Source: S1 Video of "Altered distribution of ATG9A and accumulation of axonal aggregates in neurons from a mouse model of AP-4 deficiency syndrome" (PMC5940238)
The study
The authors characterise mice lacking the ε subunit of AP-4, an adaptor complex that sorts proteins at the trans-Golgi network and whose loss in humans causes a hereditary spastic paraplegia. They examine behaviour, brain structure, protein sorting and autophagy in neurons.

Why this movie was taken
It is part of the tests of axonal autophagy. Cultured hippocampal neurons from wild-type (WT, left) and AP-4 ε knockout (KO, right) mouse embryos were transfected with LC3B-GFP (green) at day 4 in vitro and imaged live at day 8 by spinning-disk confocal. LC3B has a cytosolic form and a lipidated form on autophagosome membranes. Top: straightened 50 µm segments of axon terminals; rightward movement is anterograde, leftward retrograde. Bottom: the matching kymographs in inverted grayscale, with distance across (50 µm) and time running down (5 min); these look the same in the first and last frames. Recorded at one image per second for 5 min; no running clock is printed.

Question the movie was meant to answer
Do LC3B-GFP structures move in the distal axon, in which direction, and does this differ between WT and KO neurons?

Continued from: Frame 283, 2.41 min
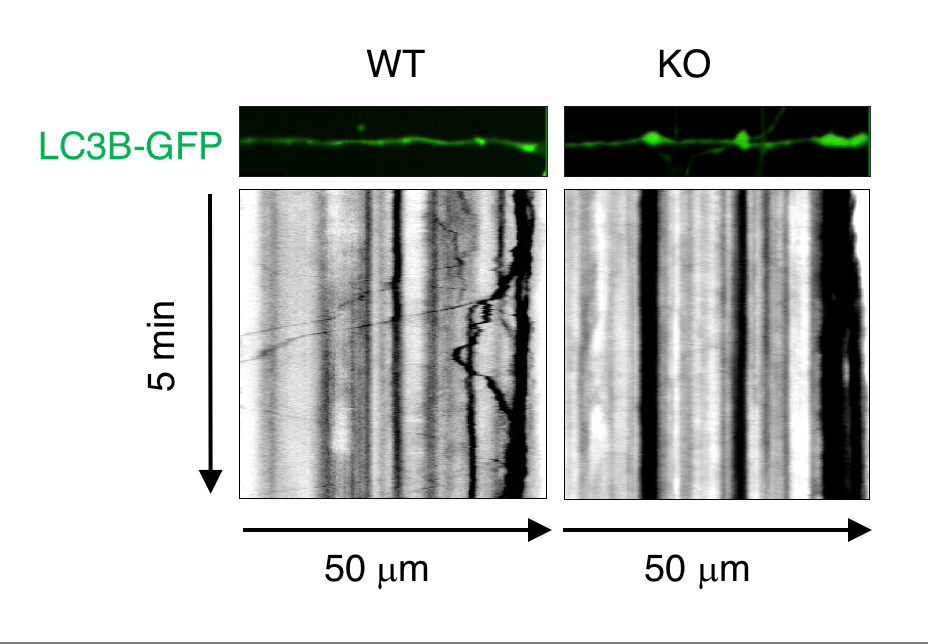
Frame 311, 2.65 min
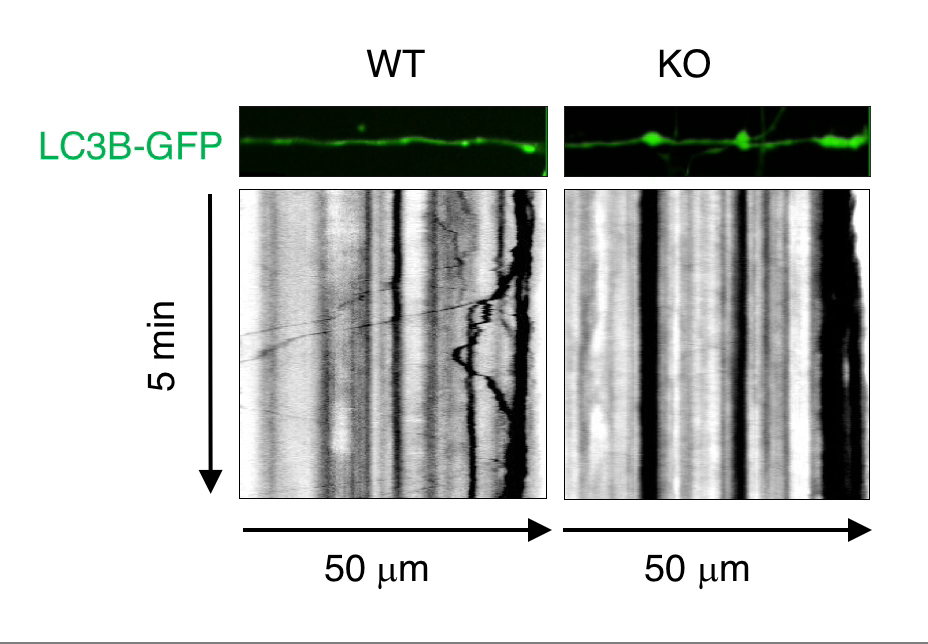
The wild-type axon separates its paired LC3B structures again, this time by sending one retrogradely. The pair stays together as a compact spot until about 2.53 min. Within roughly three seconds the brighter member then moves about 2 µm toward the soma and almost stops, leaving a dimmer partner behind. That is close to 0.7 µm/s, so dynein probably won briefly before opposing kinesin or a tether held the cargo back. Parting again after contact favours two autophagosomes that had not fused, although fission of a merged organelle remains possible.

The exported punctum farther along the shaft slows to about 0.4 µm/s, covering 5 to 6 µm, so even a cargo on a long retrograde run is not pulled evenly. The LC3B body at the tip stays put as one mass, which leaves clustering or fusion there unresolved.

The knockout terminal flattens its inner peak, while its front lobe thins at the upper corner into a fine projection, probably through actin-driven remodelling. Its swellings remain fixed and no punctum leaves.

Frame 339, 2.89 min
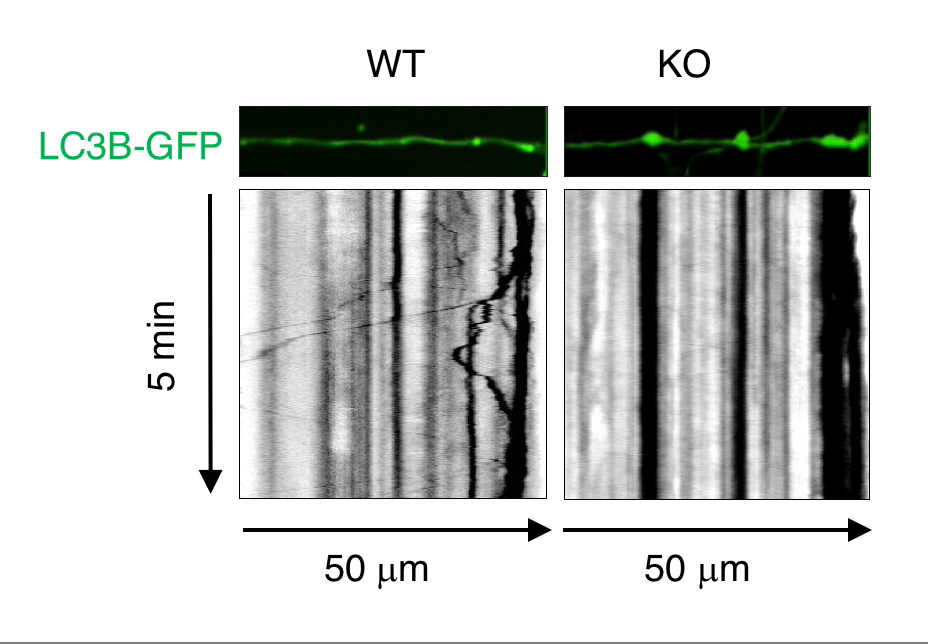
The wild-type axon reverses its inner LC3B structure, sending it anterogradely back to the partner it left. The brighter punctum stays near its inner position for roughly the first seven seconds. It then returns about 2 µm toward the tip, leaving one compact spot, and the kymograph bends outward here too. Kinesin probably gained the upper hand over dynein on the same cargo; recoil of a tether is less likely but possible. A third meeting still need not mean fusion. Such reversals fit the bidirectional phase described for young autophagosomes near axon tips, before sustained retrograde transport.

The other cargo has passed beyond that phase: the punctum released from this same region a minute ago hesitates for a few seconds, then reaches the inner end of the recorded segment at about 2.85 min. It has travelled some 40 µm in about a minute, pauses included. The LC3B body at the tip stays put.

The knockout terminal pinches a waist between its inner body and front lobe, while the fine upper corner projection thickens. Local contraction or thinning of the cytoplasm probably displaces LC3B-GFP there, and a pale slit in the kymograph marks the same gap. Both lobes stay at the tip, so this is reshaping rather than cargo departure, and the two swellings remain fixed.

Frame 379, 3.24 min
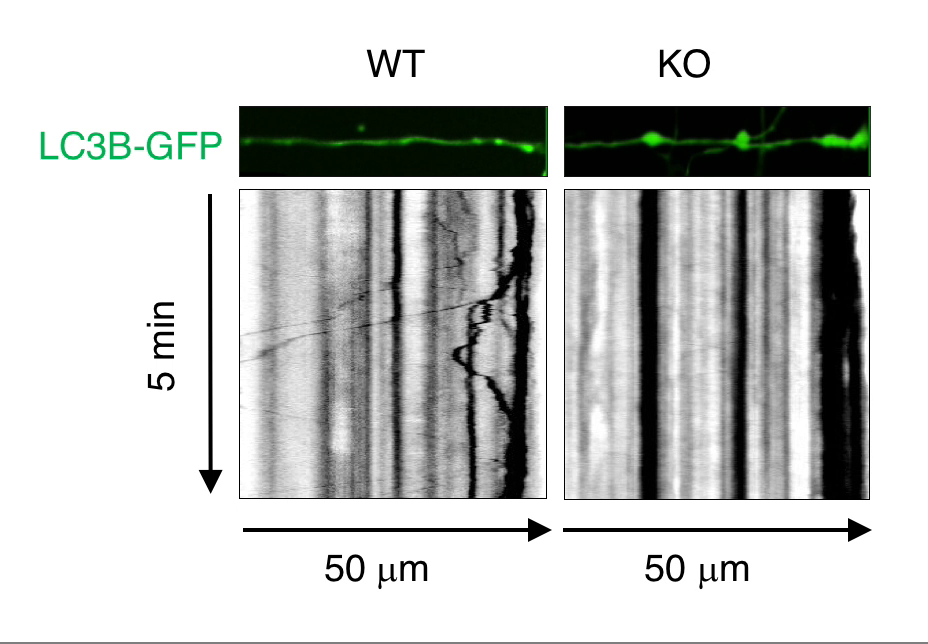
The wild-type axon parts its two LC3B structures once more, now sending one anterogradely while the other stays behind. The pair remains one compact spot until about 2.95 min and starts to stretch toward the tip by 3.01 min. In the next three to four seconds the outer member runs roughly 2 to 2.5 µm, about 0.7 µm/s, then creeps and pauses some 3.5 µm from its dimmer partner. That speed suits kinesin taking over on one cargo while its neighbour is held by a tether or balanced motors. Separating after every contact further favours two unfused autophagosomes. In the kymograph the outer track goes on to meet the tip, the opposite of sustained retrograde export.

The knockout terminal partly refills its waist, and its fine upper corner broadens into a wedge, probably as cytoplasm carrying LC3B-GFP follows actin-driven protrusion. That refilling supports reversible reshaping. Both swellings stay fixed and no punctum leaves.

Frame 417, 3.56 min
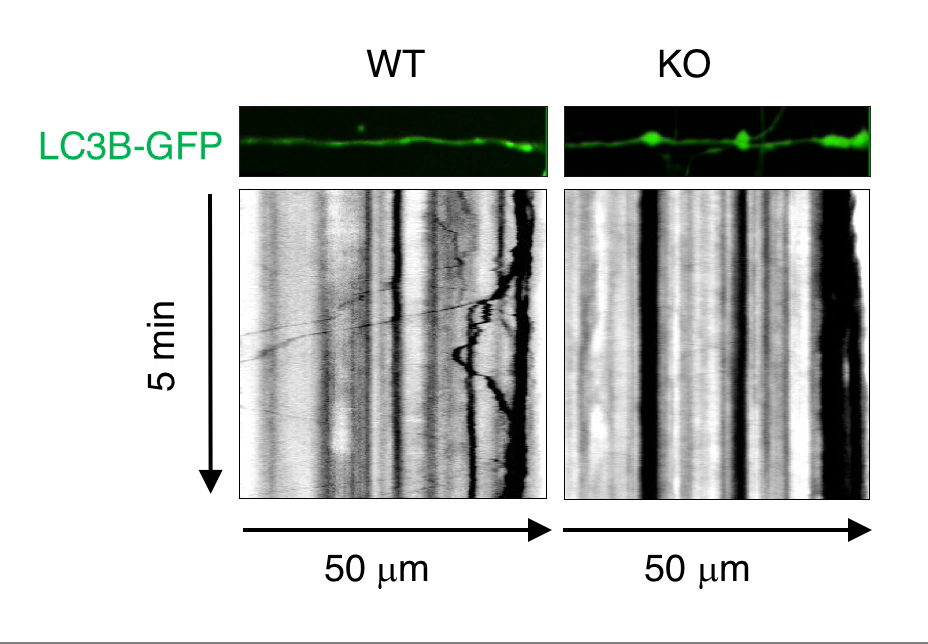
The wild-type axon keeps carrying the outer LC3B structure anterogradely, now slowly, and brings it close to the tip body without merging them yet. The punctum moves less than a micrometre in the first few seconds, then creeps, gaining roughly 2 µm in 19 seconds, or about 0.1 µm/s. That is well below its earlier burst, so kinesin is probably working against dynein, a tether or the crowded terminal; slow cytoplasmic drift is also possible. The dimmer partner stays behind, as expected if each autophagosome has its own balance of motors and anchors. The kymograph track meets the tip a few seconds from now, so this cargo is returning to the terminal rather than being exported.

The knockout terminal shortens its pointed upper corner and rounds the front lobe, while a shallow notch still divides it from the inner body, probably through continuing actin-driven remodelling. Both swellings stay fixed, and no distinct punctum leaves them or the tip.

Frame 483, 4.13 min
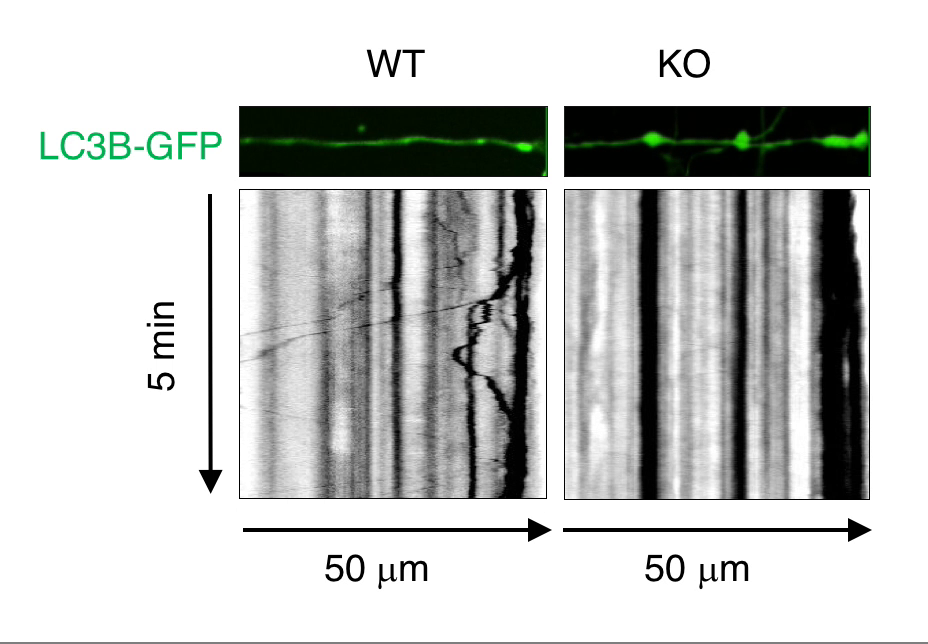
The wild-type axon completes the anterograde return of its outer LC3B structure and carries a second, much fainter one over a long anterograde distance. The returning punctum covers the last 2 µm or so over about 11 seconds, and by roughly 3.75 to 3.84 min it and the tip body form one compact spot that stays single. Kinesin probably finished the trip, with docking or crowding then holding the cargo. This could be fusion with another autophagosome or an endolysosome, but LC3B alone cannot tell fusion from close contact. The dimmer partner stays several micrometres behind. For this cargo the net result is a local round trip, not export to the soma.

The faint punctum enters from the soma side at about 3.58 min and crosses roughly 30 µm of shaft by the end of the interval, close to 1 µm/s with a brief slowing. Kinesin is the likely motor. It may be an autophagosome that reversed or formed farther back, or another LC3B-bearing organelle on its way to the terminal. Transport in this axon is therefore not exclusively retrograde.

The knockout terminal barely changes: its front corner rounds and draws back slightly while the notch persists. Both swellings stay fixed and no punctum leaves, so the contrast between these two axons holds.

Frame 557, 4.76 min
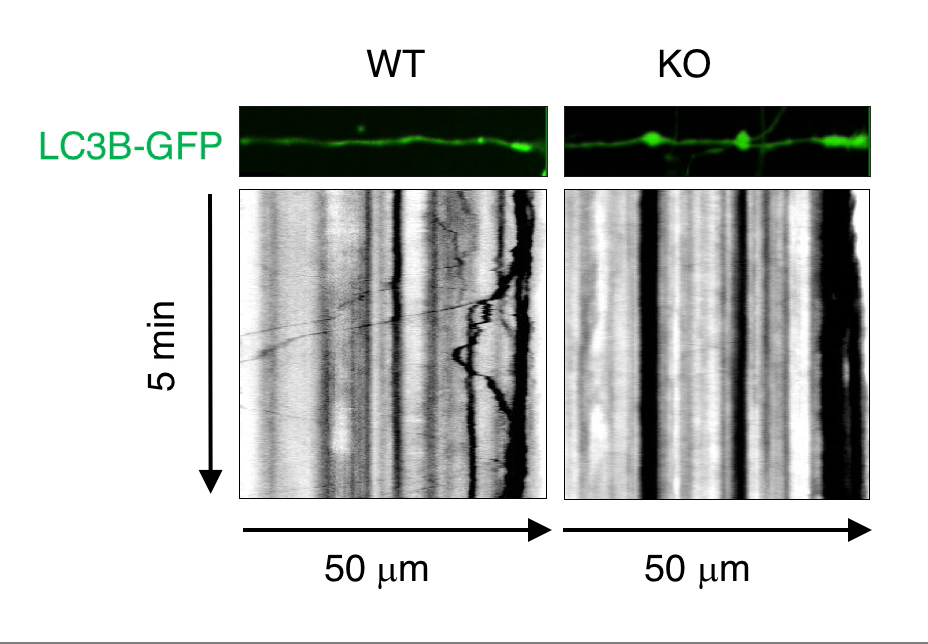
The wild-type axon still holds its returned LC3B cargo at the tip, but the combined body loosens. It alternates between compact and elongated, ending stretched about 1 to 2 µm toward the soma. This fits several autophagosomes sliding past one another, or one tubular organelle pulled by opposing motors, so complete fusion into a single round organelle looks less likely. The dimmer partner stays several micrometres behind as a distinct spot, probably tethered or with balanced motors.

Fainter cargo keeps moving around it. The anterograde punctum slows as it nears the dimmer partner at about 4.2 min and is lost there. From about 4.55 min two weak puncta leave the zone between partner and tip and head retrogradely, the first covering about 12 µm in 12 seconds, which suits dynein. They are close to the limit of what can be seen over cytosolic LC3B.

The knockout terminal withdraws its raised upper corner, and its front ends lower and fringed with short spikes while the notch becomes shallower, probably through continued actin turnover. Both swellings stay fixed and no punctum leaves. Because the tip remains motile, the missing LC3B movement is not general inactivity. Too few autophagosomes forming, perhaps from poor ATG9A supply, would explain it, but so would failed transport or puncta hidden by cytosolic LC3B. One axon per genotype cannot decide.

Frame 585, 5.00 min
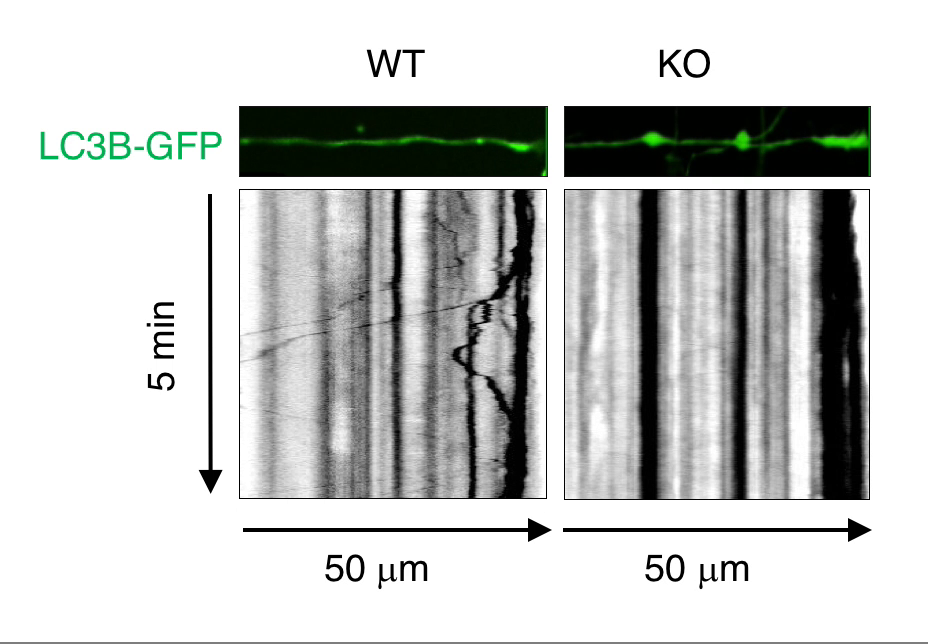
The wild-type axon ends the recording with its returned LC3B cargo still held at the tip while fainter structures leave toward the soma. The combined body finishes drawn out into a taper pointing toward the soma, and the dimmer partner remains a distinct spot several micrometres behind. Opposing motors probably keep tugging on a cluster or tubular organelle that stays tethered, though a change in terminal shape could look the same. On the shaft, the leading faint punctum runs on for about 17 µm in 12 seconds, a fast dynein-like pace, while the one behind it pauses about 12 to 13 µm from the tip; both are only just visible.

The knockout terminal smooths into a wedge: its notch fills and its blunt inner shoulder slopes back into the axon shaft, while fine spikes persist at the upper front. Cytoplasm carrying LC3B-GFP probably redistributes within the actin-driven tip. This is not cargo export, since no punctum separates and both swellings stay fixed.

Over five minutes, the wild-type axon moved LC3B structures both ways: bright ones locally near the tip, and fainter ones over long distances, mostly retrogradely. The knockout axon showed almost only edge motility, which fits impaired autophagosome formation or transport but cannot distinguish them.

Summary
In axons generally, autophagosomes form near the tip, move back and forth under dynein and kinesin, and then travel toward the soma. LC3B-GFP marks their membranes but also fills the cytosol. In the wild-type axon, a faint structure moved anterogradely along the shaft (0.2 to 0.65 min), waited, then ran retrogradely from about 1.2 min and reached the inner end of the segment by 2.4 min. The tip cluster spread from about 1.2 min, and one group moved inward by 1.78 min. One member of that group left at about 1.83 min and travelled some 40 µm retrogradely in a minute, pausing where the first runner had paused. The two structures left behind repeatedly met and parted, and one made a retrograde excursion (about 2.5 to 2.65 min), reversed, and rejoined the tip by about 3.8 min while its partner stayed behind. A faint anterograde run followed (3.6 to 4.2 min), and two weak retrograde ones began after 4.5 min. In the knockout axon, two swellings stayed fixed and no punctum visibly left them or the terminal. The terminal kept remodelling, probably through actin turnover, and advanced until it reached the segment limit near 2 min. That tip was therefore active even though LC3B cargo transport was not visible.

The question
The movie answers partly. LC3B-GFP structures do move in the wild-type axon, in both directions. Two clear retrograde runs (1.2 to 2.4 and 1.83 to 2.85 min) can be followed in the live segment as well as the kymograph, at about 0.8 to 1 µm/s between pauses, close to the speed measured for autophagosomes in other hippocampal axons (PMC12005456). One faint anterograde run crosses most of the segment. The brighter structures near the tip mostly move locally, with net return to the tip. In the knockout axon, shape change at the tip is the only clear movement. Its shaft shows only diffuse brightness changes, although a punctum as faint as the wild-type anterograde one should have been visible there. The two axons therefore differ, but one per genotype cannot establish a genotype effect. In another AP-4 ε knockout, motile LC3 structures were fewer and ran shorter distances retrogradely, but were not absent (PMC6999640). The movie also cannot separate reduced autophagosome formation from failed transport or puncta hidden by cytosolic LC3B in the swellings and terminal.

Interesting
1. The knockout axon keeps two fixed, bright swellings. They could hold stalled organelles, or be varicosities filled with cytosolic LC3B; thin neurites near one make a branch or crossing possible. In another AP-4 ε knockout, distal axonal swellings contained accumulated ER (PMC6999640). Their immobility here is clear, their content unknown. A cytosolic red fill, an ER marker, lipidation-deficient LC3B-GFP and correlative electron microscopy across many axons would test this.

2. From one wild-type cluster, one structure runs some 40 µm toward the soma, one makes a local round trip and one stays. This suggests separate autophagosomes with individual motor balances, tethers or maturation states. I am fairly confident of the separations, less so that no fusion occurred. Two-colour imaging with LAMP1 or Rab7, plus acute dynein inhibition, would help.

3. The knockout tip resembles an active growth cone and advances at least 1 to 2 µm, whereas the wild-type tip looks slender. The axons may be at different growth stages, or AP-4 loss may alter terminal growth. The motility is clear, but any link to genotype is speculative. Blinded imaging of many tips with actin and membrane markers, plus AP-4 ε rescue, would test it.

